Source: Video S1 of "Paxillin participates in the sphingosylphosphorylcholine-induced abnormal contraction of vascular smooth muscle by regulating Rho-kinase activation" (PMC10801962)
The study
The authors ask whether paxillin, a focal adhesion protein, has a role in how vascular smooth muscle responds to the bioactive lipid sphingosylphosphorylcholine (SPC). They use cultured human coronary artery smooth muscle cells (CASMCs) with or without paxillin knockdown, and mice lacking paxillin in smooth muscle.

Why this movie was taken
It is the control half of a pair; the companion movie shows cells with paxillin shRNA. The human CASMCs here were infected with control shRNA lentivirus, grown to 90–100% confluence in a glass-based dish, then kept 48 h in medium without serum or growth factors. SPC (30 µM) was added to the medium and the cells were recorded on a Keyence BZ-9000 microscope. No fluorescent marker is described for this recording; the single grey panel looks like transmitted light (probably phase contrast). One image every 30 s for 30 min; printed clock (h:mm:ss) runs from 0:00:00 to 0:30:00. The exact moment of SPC addition relative to 0:00:00 is not stated. Scale bar 100 µm.

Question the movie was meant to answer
Do control cells change shape or area during 30 min with SPC, and if so, when and how?

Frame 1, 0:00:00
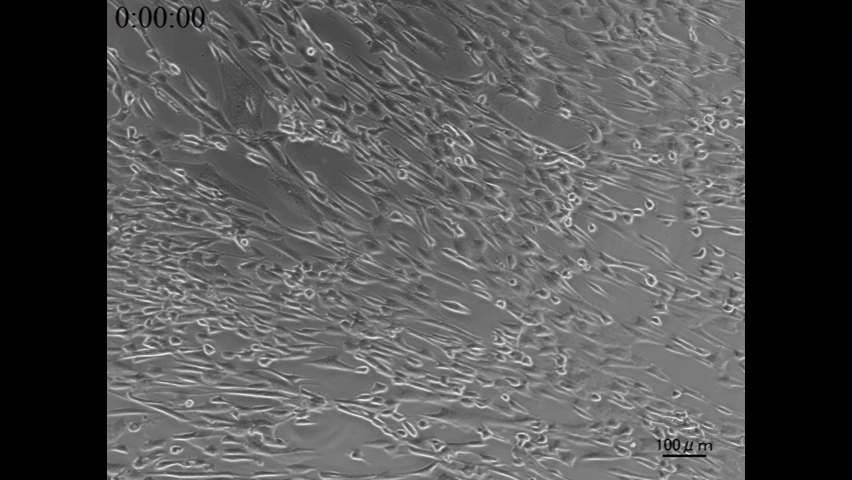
These human coronary smooth muscle cells form a contractile sheet in which each cell's actomyosin bundles pull on the substrate through focal adhesions, where integrins and adaptors such as paxillin link actin to the matrix. Cell shape reflects the balance between that pull and the grip of the adhesions. In other work on vascular smooth muscle, SPC activates the Src-family kinase Fyn and then Rho-kinase, which restrains myosin phosphatase and keeps myosin light chain phosphorylated, producing strong, sustained force with little rise in calcium. These cells received control shRNA, so they should retain paxillin, and the recording asks whether SPC makes them shorten or retract.

At the first time point most cells are still spread and spindle-shaped, lying parallel in swirling streams, so adhesion is broadly holding against resting tension. A few very flat, broad cells with granular cytoplasm span spaces between the streams, and strands of cells bridge other gaps, probably under tension. The layer is not seamless: open spaces already exist, and scattered cells are rounded and phase-bright, meaning thick and weakly spread. Those could be stressed by serum withdrawal, loosely attached, or already responding, since the moment of SPC addition is unknown. This frame therefore serves as the reference, not necessarily an untouched baseline.

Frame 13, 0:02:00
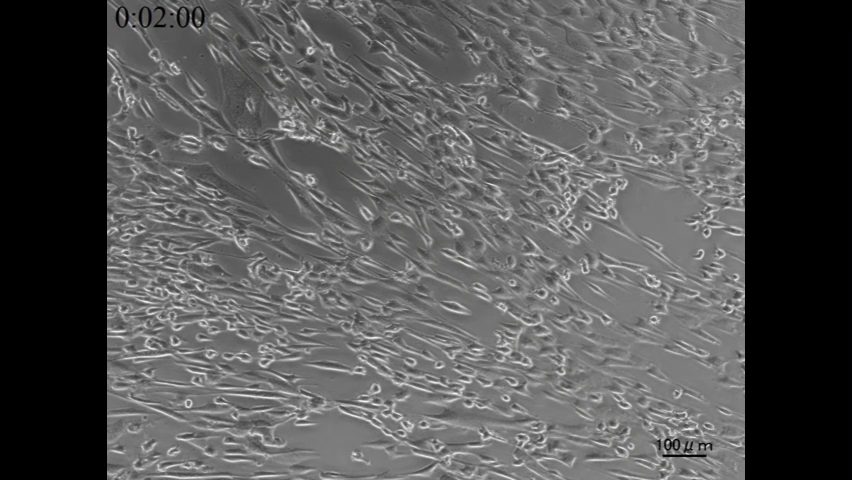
The layer is starting to contract within the first two minutes, and it gives way locally rather than evenly. On the right side, a thinly covered region crossed by a few slender spindle cells pulls apart between 0:30 and 1:00. These cells draw back by tens of micrometres into a chain of short, phase-bright bodies on the side facing the denser streams, leaving a smooth gap. A change this abrupt suggests stored tension released as adhesions or cell–cell contacts failed, followed by recoil.

The streams on the left also yield in a step. A broad granular cell still has its flat lamella at 1:00 and is a narrow strand by 1:30, while a neighbour beside it rounds up. Slender spindles and flat cells can thus both fail early, though the streams largely keep their alignment.

Rising Rho-kinase-driven myosin activity after SPC would fit, probably acting on weakly anchored cells first. Disturbance from adding the lipid, or fragility after serum withdrawal, could also contribute; without an untreated control, these frames cannot separate the causes.

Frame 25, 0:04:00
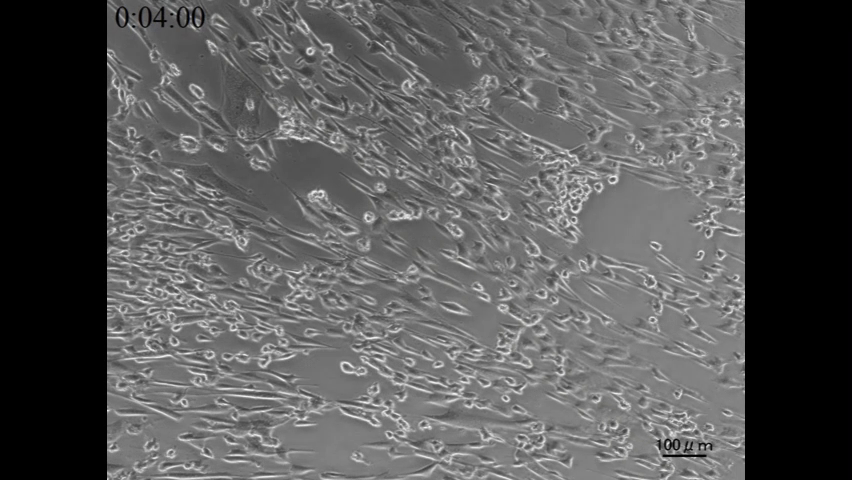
Contraction now breaks the layer at several sites, mostly at the edges of gaps and along the strands crossing them. In the upper-left streams, the strand across the open space thins by 3:00 and has parted by 3:30. Its upper end pulls back to short stubs at the cell junction, its lower end shortens toward a phase-bright clump, and two spaces merge into one. Recoil toward both anchored ends shows the strand was under tension, as suspected at the start.

Just beyond it, spindle cells collapse between 3:00 and 3:30 into a row of rounded cells. The largest release comes between 3:30 and 4:00: a long spindle strand along the lower margin of the right-hand gap snaps, its far end shrinking to a stub with a round cell at the tip. The gap widens by about a quarter as its bordering cells jump back tens of micrometres into a tight, rounded cluster. Another space opens in the lower streams. Gathering into clusters suggests cell–cell contacts outlast some substrate adhesions, and each break probably shifts load onto neighbours.

Most stream cells remain elongated and aligned. The spread to several sites fits a continuing SPC-driven rise in myosin force better than a single disturbance, but does not prove it.

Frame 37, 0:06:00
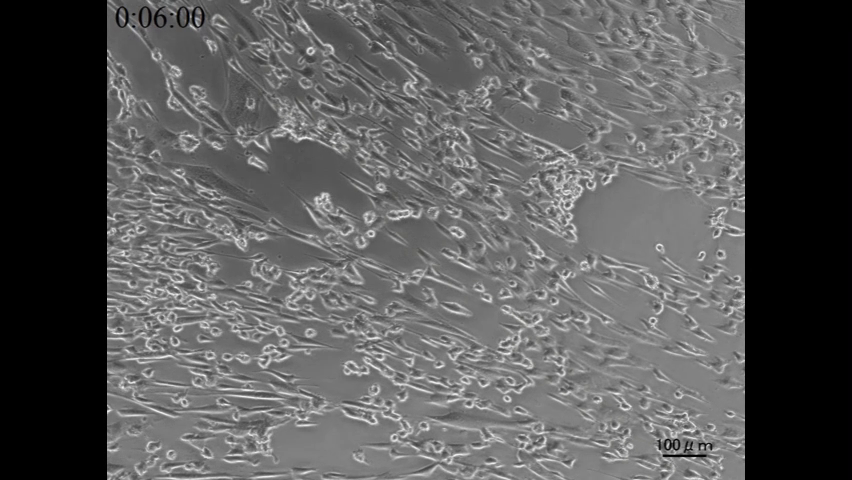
The sheet keeps contracting, but more through steady shortening of individual cells and compaction of gap edges than through sudden rupture. At the lower-left gap, cells on the left margin draw in between 4:30 and 5:00 into a thick, phase-bright rim, enlarging the space. Across the large right-hand gap, loosely spread cells on the far side gather into a compact clump, so this opening is now pulled from both sides.

The lower remnant of the parted strand keeps its fine tail until about 5:30 and has shortened by 6:00, while cells beside it round up. A tail that outlasts the initial recoil was probably still held by residual adhesions, which then yielded under continuing myosin pull.

Flatness alone does not decide which cells give way: two broad granular cells beside the upper-left gap remain spread, so local grip and load probably matter more. Many stream cells also stay elongated. Progressive tightening fits sustained Rho-kinase activity, though the movie reports shape, not signalling.

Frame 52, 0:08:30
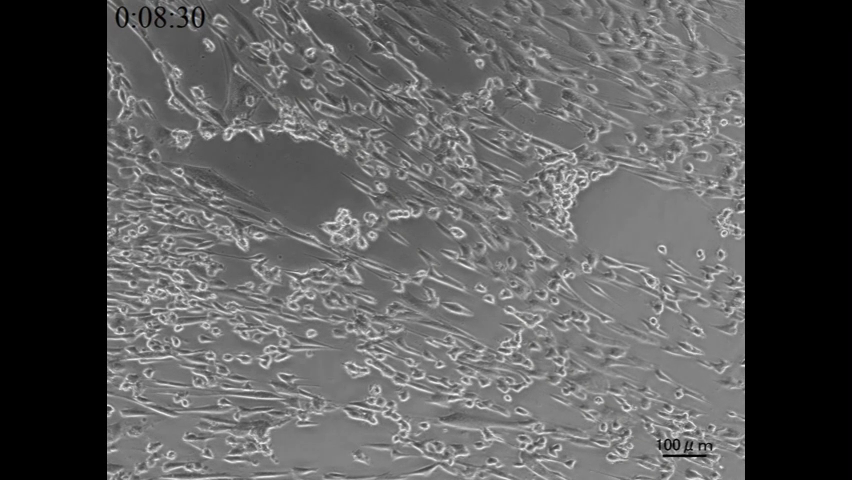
The contracting sheet makes another abrupt release at the upper-left gap, then slows sharply. Between 6:00 and 6:30 a short pair of cells stranded in the gap disappears from the open space as a phase-bright cell appears on the upper rim, and the clear area of the gap grows by about a quarter. If these are the same cells, they moved about 70 µm within 30 s, far too fast for crawling. That implies recoil along a thin tether to the rim after their last adhesions let go, although detachment and drift cannot be excluded.

Over the same 30 s the clump opposite loses its elongated base, and by 7:00 it is a compact rosette of rounded cells, held together by contacts that outlast its spread attachments.

From 7:00 the gap outline barely changes, the right-hand cluster tightens only slightly, and the broad granular cells and many spindles stay spread. Yet rounded cells do not respread, so contractile force is probably sustained rather than fading, balanced for now by the adhesions that survived.

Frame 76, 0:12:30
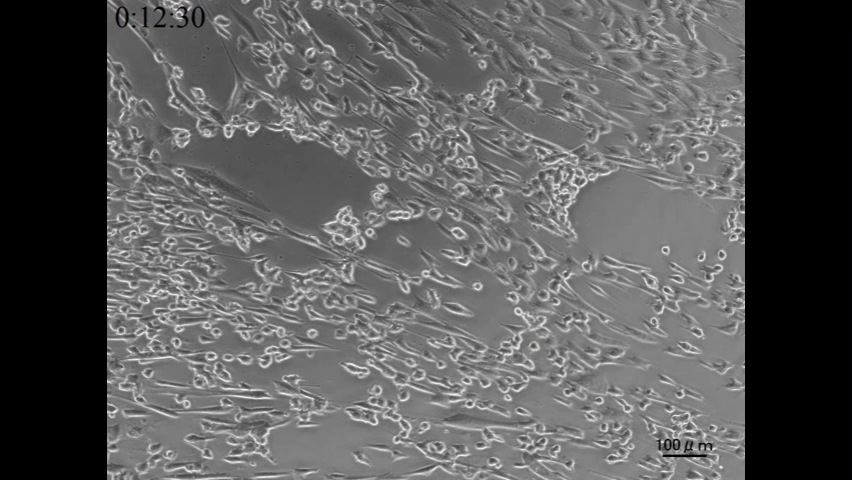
The sheet is in slow contraction punctuated by local releases, so the slowing by 8:30 was only a pause. On the right margin of the upper-left gap, a spindle cell draws in its fine tip by 9:00, holds a shorter pointed shape through 11:00, and by 11:30 only rounded cells remain there. Slow shortening followed by abrupt rounding suggests adhesions yielding one by one under steady pull until the last few fail together.

The broad granular cell above this gap shows the slow course best. From about 8:30 its upper corner draws down in small steps, roughly 50 µm by 12:30, leaving a narrowed triangular body tied to the upper streams by one long process, while the similar cell on the lower-left margin stays spread. In the central streams, cells bordering a thinly covered area shorten and round. Between 11:30 and 12:00 one small cell there snaps about 50 µm along a thin tether to the far border, opening a clearer space.

Such delayed failures fit sustained Rho-kinase-driven tension and differing local grip, although fatigue after serum withdrawal remains possible. Most stream cells keep their shape and alignment, and rounded cells still do not respread.

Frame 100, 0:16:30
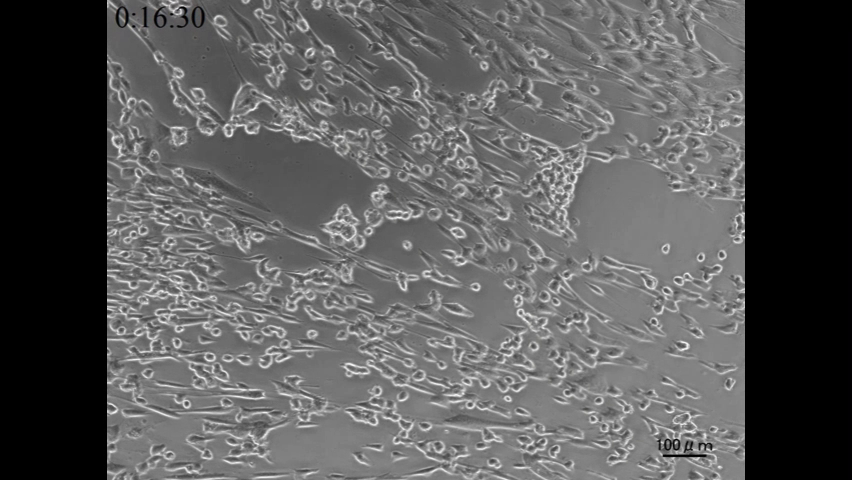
The sheet is still generating tension, and the upper border of the large right-hand gap begins to fail much as the earlier strand did. From 12:30 to 15:30, rounded cells along this border slowly draw into the neighbouring cluster, while long spindle cells beyond them still bridge to the denser cells on the right. Between 15:30 and 16:00 these spindles part. One end shortens to a stub against the cluster and the other draws up among short cells on the far side, but at 16:30 fine processes still cross between them. A clearer space also opens just above as its bordering cells pull back.

Slow compaction followed by sudden parting suggests the contracting cluster loaded the bridge until its contacts or anchorage gave way, leaving a few threads to carry the load. Sustained Rho-kinase activity could maintain such a pull, though it is not measured here.

Near the upper-left gap, the collapsed granular cell contracts further, its long process thinning, while the broad cell on the lower-left margin stays spread. Most streams change little, and spindle cells below the right-hand gap remain elongated, so local load and grip still seem to decide where the layer breaks.

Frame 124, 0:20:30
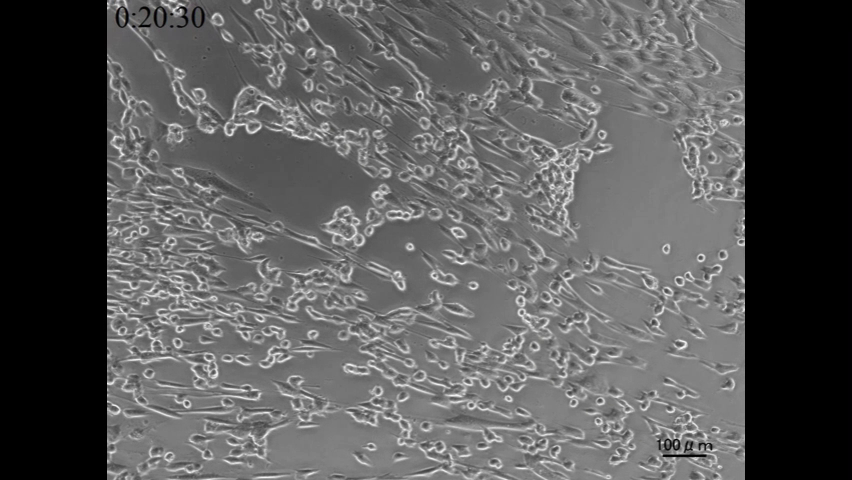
The right-hand gap completes its break here, and the sheet then slows again. The fine processes left from the spindle bridge separate between 16:30 and 17:00. The far-side cells recoil about 50 µm by 17:30 and form a compact rim by 18:00, joining the gap to the space above and enlarging it by about a quarter. Movement this fast implies release of stored elastic tension rather than crawling; the cells probably lost their last substrate anchorage while staying attached to one another. The stub beside the cluster also shortens by 18:00.

From 18:00 to 20:30 the new rim compacts only slightly and the gap keeps its size. The dense spindle cells above become the new border and stay aligned.

In the centre, spindle cells shorten or round and the clearing there keeps widening slowly. The collapsed granular cell at the upper-left gap becomes more compact, while the broad cell opposite stays spread. With no visible respreading, sustained contraction remains likely, probably through Rho-kinase, though weakening adhesion could contribute.

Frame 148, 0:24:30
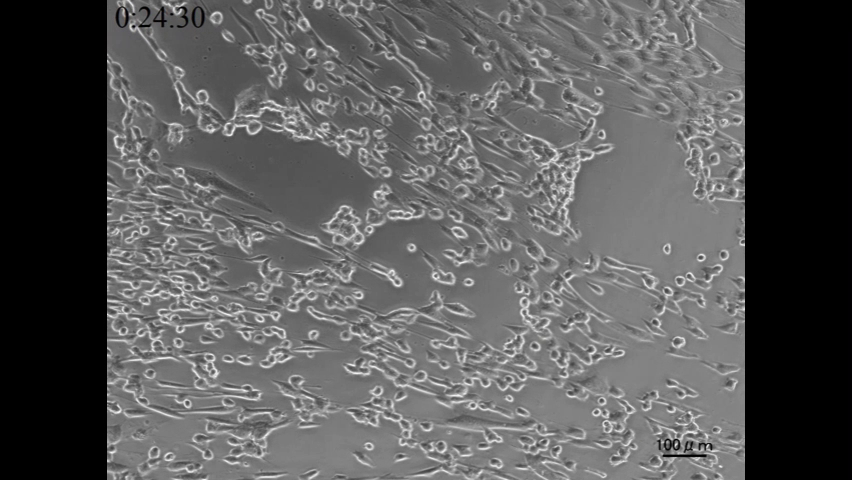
The sheet is close to a mechanical plateau at its two large gaps, whose outlines barely move, so adhesions and contacts there largely balance the pull. Elsewhere it still yields: the central clearing widens by roughly a sixth as cells around it shorten, and between 23:00 and 24:30 spindle cells in the streams below the large right-hand gap draw up into short, phase-bright bodies.

A different change appears above the upper-left gap. Between 21:30 and 22:00 the collapsed granular cell loses its thick, bright margin and becomes a dull, granular patch, and its long, thin process toward the upper streams vanishes in the same 30 s. The patch then stays dull. Release of the process could have let the cell flatten, but it sends out no clear lamella. Swelling or membrane failure seems at least as likely, perhaps from mechanical damage, serum-withdrawal stress or the membrane-disrupting action of a lysolipid at 30 µM; no viability marker settles it. A smaller cell beside the rosette dulls only briefly around 22:30 and regains a bright edge by 24:30, so its change looks more like blebbing or a shape fluctuation. Rounded cells elsewhere mostly stay rounded, consistent with sustained contraction.

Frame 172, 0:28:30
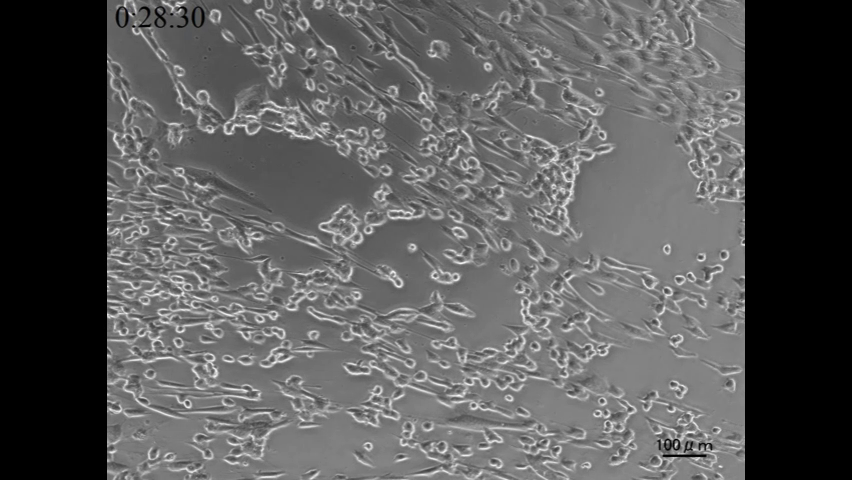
The sheet holds its mechanical plateau at the two large gaps while cells keep giving way in and around the central clearing, which widens until about 27:00. Many stream cells stay elongated and aligned.

On the clearing's lower side, a spindle cell snaps back by about 40 µm between 25:00 and 25:30 to a blunt end. Across the clearing, the end of a long strand draws in by about 26:30 from a smooth, elongated body to a shorter, lobed one. Nearby, a detached round cell crosses roughly 20 µm, most of it between 26:00 and 26:30, to join its neighbours. That is too fast for crawling, so a thin tether probably shortened, although drift is possible. Below the right-hand gap a pair of elongated cells rounds up by 26:30, and in the upper streams a forked cell pulls in its process and rounds between 28:00 and 28:30.

In the rosette, one pointed cell at the rim becomes a rounded bulge by 28:00, while borders between cells stay distinct. Cortical tension or blebbing could produce this; shape alone cannot decide. With no clear respreading, relaxation has not visibly begun, consistent with sustained, probably Rho-kinase-dependent tension on the remaining adhesions.

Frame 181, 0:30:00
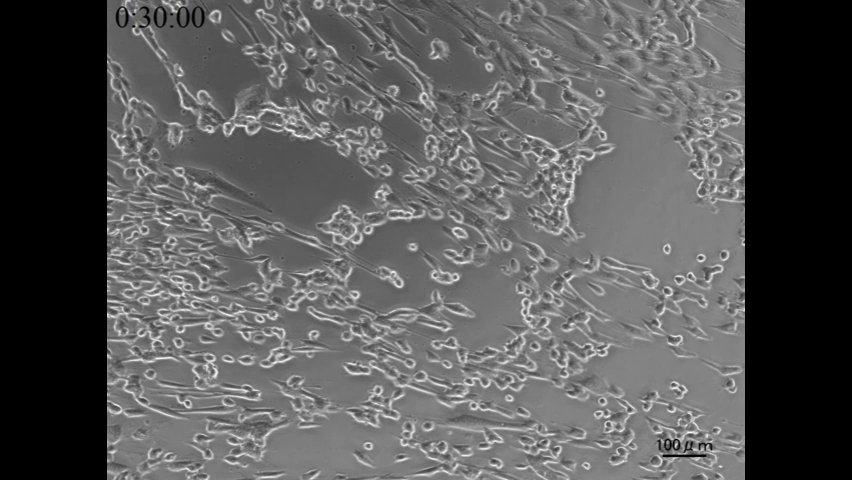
The sheet ends the recording still contracted and close to mechanical balance: the large gaps, the central clearing and the streams keep their outlines, with no clear respreading or relaxation. Only small changes remain inside clusters. In the dense central stream, one side of a clump draws in between 28:30 and 29:00 and is a compact, bright-edged body by 30:00. In the rosette, the bulge at the rim becomes lobed from 29:00 to 29:30 and is narrow and pointed again by 30:00, while neighbouring cells remain distinct. A protrusion that swells and subsides within about two minutes resembles blebbing of a cortex under tension more than lasting membrane failure, though swelling could look similar.

Over 30 min, these control cells did shorten, round and retract. Retraction began within two minutes, major ruptures and recoil continued to about 18 min, and later changes were mostly local. SPC-driven, Rho-kinase-dependent contraction fits this course, but stress or weakened adhesion is not excluded. Any role for paxillin must come from comparison with the knockdown movie.

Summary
Vascular smooth muscle cells pull on the substrate and on one another through actomyosin, while focal adhesions and cell–cell contacts resist. In other work, SPC raises myosin force through Fyn and Rho-kinase [PMC9857160]. At 0:00:00 most of these control cells were spread, aligned spindles, with a few gaps and rounded cells already present. Retraction began within two minutes: a thin region on the right tore open between 0:30 and 1:00, a strand on the upper left parted between 3:00 and 3:30, and another beside the right-hand gap snapped between 3:30 and 4:00. Cells then shortened, rounded and gathered into clusters at gap margins. Releases continued in bursts: a broad granular cell drew in stepwise from about 8:30, and the bridge above the right-hand gap parted from 15:30, its last threads separating between 16:30 and 17:00. After about 18:00 the two large gaps hardly changed, but a central clearing kept widening to about 27:00 and single cells kept shortening to the end. Many spindles stayed elongated, and no clear respreading appeared. Sustained contraction against surviving adhesions probably explains this course, although force and signalling were not measured.

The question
Yes, many control cells changed shape and covered less substrate, but the movie answers the question only partly. Between 0:00:00 and 6:00 spindle and flat cells shorten, round and retract, opening the main gaps. Clear, bare-looking area rises from about 7% to 21% of the field; about a third of that rise is reached by 6:00, half by 10:00 and four-fifths by 18:00, and it persists at 30:00. The sequence suggests uneven contraction in which tension builds and adhesions or contacts then fail abruptly. Single-cell area was not measured, very flat cells may count as bare, and gap size also reflects whole sheets recoiling. With the moment of SPC addition unknown and no vehicle control, neither latency nor SPC as the cause can be established. In the knockdown companion, cells also round, but no comparable tears open and bare-looking area rises only from about 3% to 5%. That layer started denser, and one field of each cannot establish paxillin's role.

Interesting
First, similar broad cells behave differently: one above the upper-left gap draws in from about 8:30 and is narrow by 12:30, while another on its lower-left margin stays spread to 30:00. The difference is clear; its cause is uncertain. It could reflect local load, adhesion strength or phenotype. Traction-force microscopy followed by staining the same cells for paxillin, phosphorylated myosin light chain and contractile markers would help separate these.

Second, neighbouring cells often stay together while losing substrate, forming the rosette and the right-hand cluster. I am fairly confident that cell–cell attachment outlasts spreading there, but which molecules hold is unknown. N-cadherin and paxillin reporters, with cadherin blockade or laser cutting of strands, could test whether contacts transmit load and spread failure.

Third, the collapsed granular cell turns dull between 21:30 and 22:00, just as its long process vanishes, and remains so at 30:00. Membrane damage is plausible, but flattening after release is possible; confidence is low. A membrane-impermeant dye, an SPC dose series and a vehicle control would test this.

